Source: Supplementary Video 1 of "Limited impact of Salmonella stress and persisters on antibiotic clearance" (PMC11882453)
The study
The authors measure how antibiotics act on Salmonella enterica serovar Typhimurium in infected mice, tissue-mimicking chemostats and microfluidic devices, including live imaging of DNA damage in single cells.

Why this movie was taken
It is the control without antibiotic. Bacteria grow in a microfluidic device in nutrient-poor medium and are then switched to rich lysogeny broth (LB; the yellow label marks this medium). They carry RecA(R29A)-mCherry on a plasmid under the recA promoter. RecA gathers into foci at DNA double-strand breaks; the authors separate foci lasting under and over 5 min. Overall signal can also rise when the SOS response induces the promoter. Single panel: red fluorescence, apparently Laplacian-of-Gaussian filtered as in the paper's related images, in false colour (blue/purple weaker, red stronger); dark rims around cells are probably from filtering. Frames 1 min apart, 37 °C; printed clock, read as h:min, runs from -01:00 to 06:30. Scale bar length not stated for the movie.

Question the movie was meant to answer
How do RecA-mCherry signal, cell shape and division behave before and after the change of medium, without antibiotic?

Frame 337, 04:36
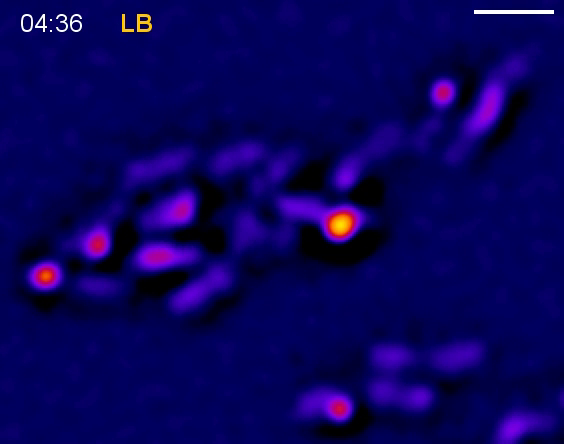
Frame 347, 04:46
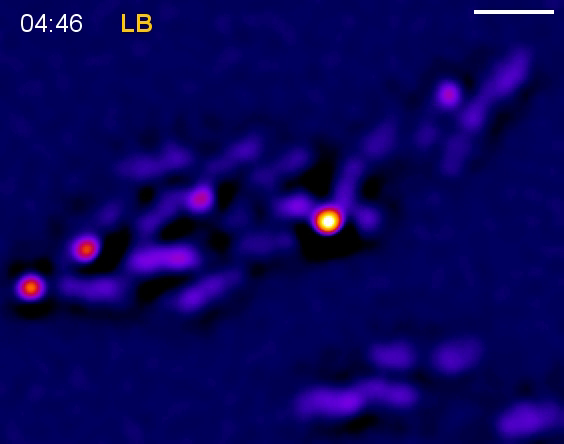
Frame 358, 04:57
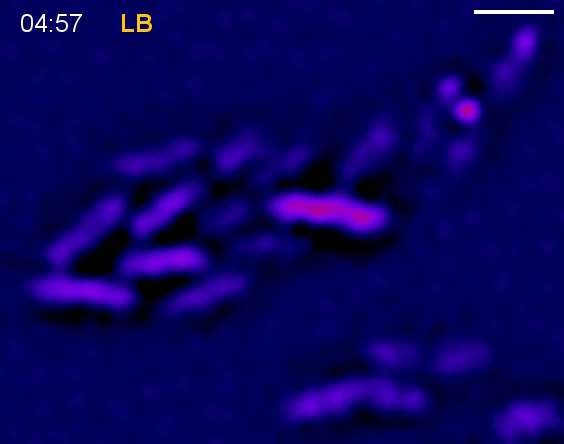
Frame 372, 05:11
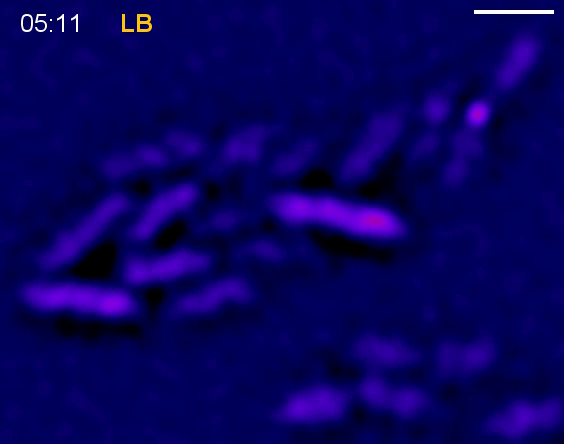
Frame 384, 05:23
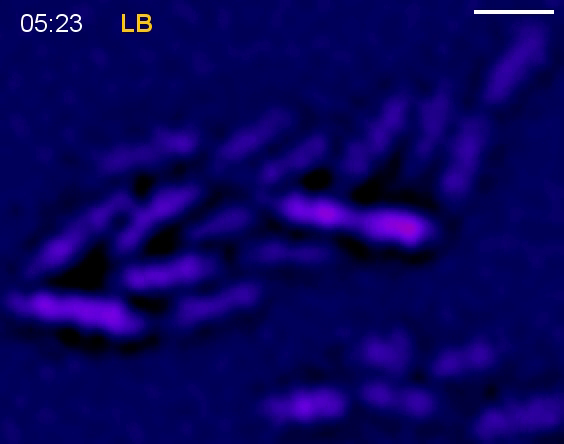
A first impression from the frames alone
A dim cell becomes RecA-rich and long after its lasting LB focus, then still divides. Seen: this rod is faint at 04:21 and holds a polar focus from 04:34 to at least 04:47. At 04:57-05:00 RecA fills it more strongly than before, and by 05:11-05:23 it is among the brightest cells. It elongates clearly, and its division is complete only after about 05:42. Established: a lasting RecA filament can trigger LexA cleavage and raise recA expression. Inference: this may be a single-cell sequence of focus, mild SOS and slightly delayed division, hidden within a population that does not rise. The notes did not follow this rise.

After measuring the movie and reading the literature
Cell's RecA rise begins before the LB focus
In one measured Salmonella cell, RecA was already climbing about 20 minutes or more before the switch to rich medium, so the bright RecA spot that followed the switch did not start the rise, although it may have helped it continue.

In this one cell the LB focus did not start the RecA rise; whether it helped sustain it cannot be tested here. There are no raw images, SOS reporter, lexA control or second untreated movie, and I measured six cells.

The rod at the colony's left edge broadly does what the reader saw. LB is labelled from frame 331. Minutes later compact RecA foci appear in many cells together: well-isolated ones go from none at frame 334 to nine at frame 341, with almost none after 375. The target keeps a polar focus, with a dip, until about 04:55; then its body refills, it elongates, and it has clearly divided by 05:43-05:45. Because the movie is Laplacian-filtered, I recovered intensity values, fitted rod plus focus with overlapping neighbours, and measured the mid-rod ridge. The estimated total rises from about 120 to 500, the ridge from 17 to 36.

Timing undoes the proposed order. The total was already 191 at frames 316-324 and 233 at 325-334. A broken-line fit bends near frame 300, about 04:00. Log slope was 1.14 per hour before the focus and 0.71 after.

Counts agree. In poor medium 5 of 6 measured cells rose, without LB. After LB, 1 of 5 measured focus-bearing cells rose; U, V and M fell and H did not rise. The rod's ridge is flat from frame 358 while neighbours fade, so its growing prominence is partly relative. Its division lies within the neighbours' spread by eye.

Some measurements go the other way. The total doubles again after LB, and of five earlier risers only this cell continues, so LB or its focus may have prolonged synthesis. The neighbours' falling totals are implausible for a stable protein in growing cells, so post-LB values probably read low; a rough correction makes the two slopes about equal. The immediate pre-label slope alone is poorly determined. Faint condensations at 03:42-03:46 and 03:52-03:55 precede the rise, but are barely above the cell's noise.

Thus the pre-LB onset is seen; its cause, mild SOS or plasmid-reporter drift, is untested. The source paper already reports LB foci in about 40% of cells, SOS after few of them, and division in step with undamaged cells; Extended Data Fig. 1h uses this movie and appears to mark this focus. Rapid repair with a modest division delay is known in E. coli; uneven SOS expression in Salmonella is known too (abstract). Video 2 repeats the LB-linked foci under drug treatment. What remains is a caution about timing in one cell; interest is low.

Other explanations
1. LB focus triggers SOS in T (the reader's reading). For: brightest stage follows the focus, T alone keeps rising, the paper says few such events trigger SOS. Against: rise precedes focus; slope not visibly raised; 4 of 5 focus-bearing cells do not rise. As sole cause 7%; as contributor to continued synthesis 30%. 2. Redistribution or filtering only. For: LoG exaggerates spots, and the body dims during the focus. Against: total and mid-rod ridge rise both before foci and after they vanish. 5%. 3. Focus drift, neighbour or edge effect of LoG. For: colony-rim cell, overlapping dark rims, clipped 8-bit data, neighbours' implausible fall. Against: overlap was fitted jointly, rise is about 4-fold, and R, also at the lower edge, falls after LB. 8%. 4. Plasmid-copy or growth-related expression noise rather than SOS. For: plasmid reporter, 5 of 6 cells drift upward in poor medium at different times. Against: nothing decisive. 40%; it competes with SOS as the cause of the pre-LB rise, not with its timing.

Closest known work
Nearest, opened: PMC11882453 (source): same movie; reports LB foci, rare SOS and unimpaired division, but no per-cell trace found. Also opened (passages): PMC8443446 (RecA homology search, E. coli): single induced breaks activate an SOS reporter, repair takes 15 +/- 5 min with minimal fitness loss, and division moves from 35 to 55 min; same logic, different breaks and reporter. Abstract only: PMC8072944 (SOS genes in S. Typhimurium): heterogeneous SOS-ON and SOS-OFF subpopulations, with variants also formed without external damage; not followed with foci. PMC2994835 (E. coli LexA-regulated genes including recA): heterogeneous single-cell expression. PMC6363387: RecA is also held in storage structures. Left as new: only that in this one cell the rise precedes the LB focus.

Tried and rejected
Non-negative deconvolution without a support limit gave an ambiguous diffuse background. The first round-focus detector found zero even in frames with obvious foci and was discarded; a wider ring fixed it. A longer fit over two kernel widths returned nothing, probably timing out; rerun with one width as a check, in agreement with the separate fit at another width in a check. No duplicate frames and constant background 15, so no splice or rescaling explains the rise. The ball as a detached upright cell was considered: ball and dim body rejoin as one longer rod at frame 358, so it is not needed, though not excluded without phase contrast.

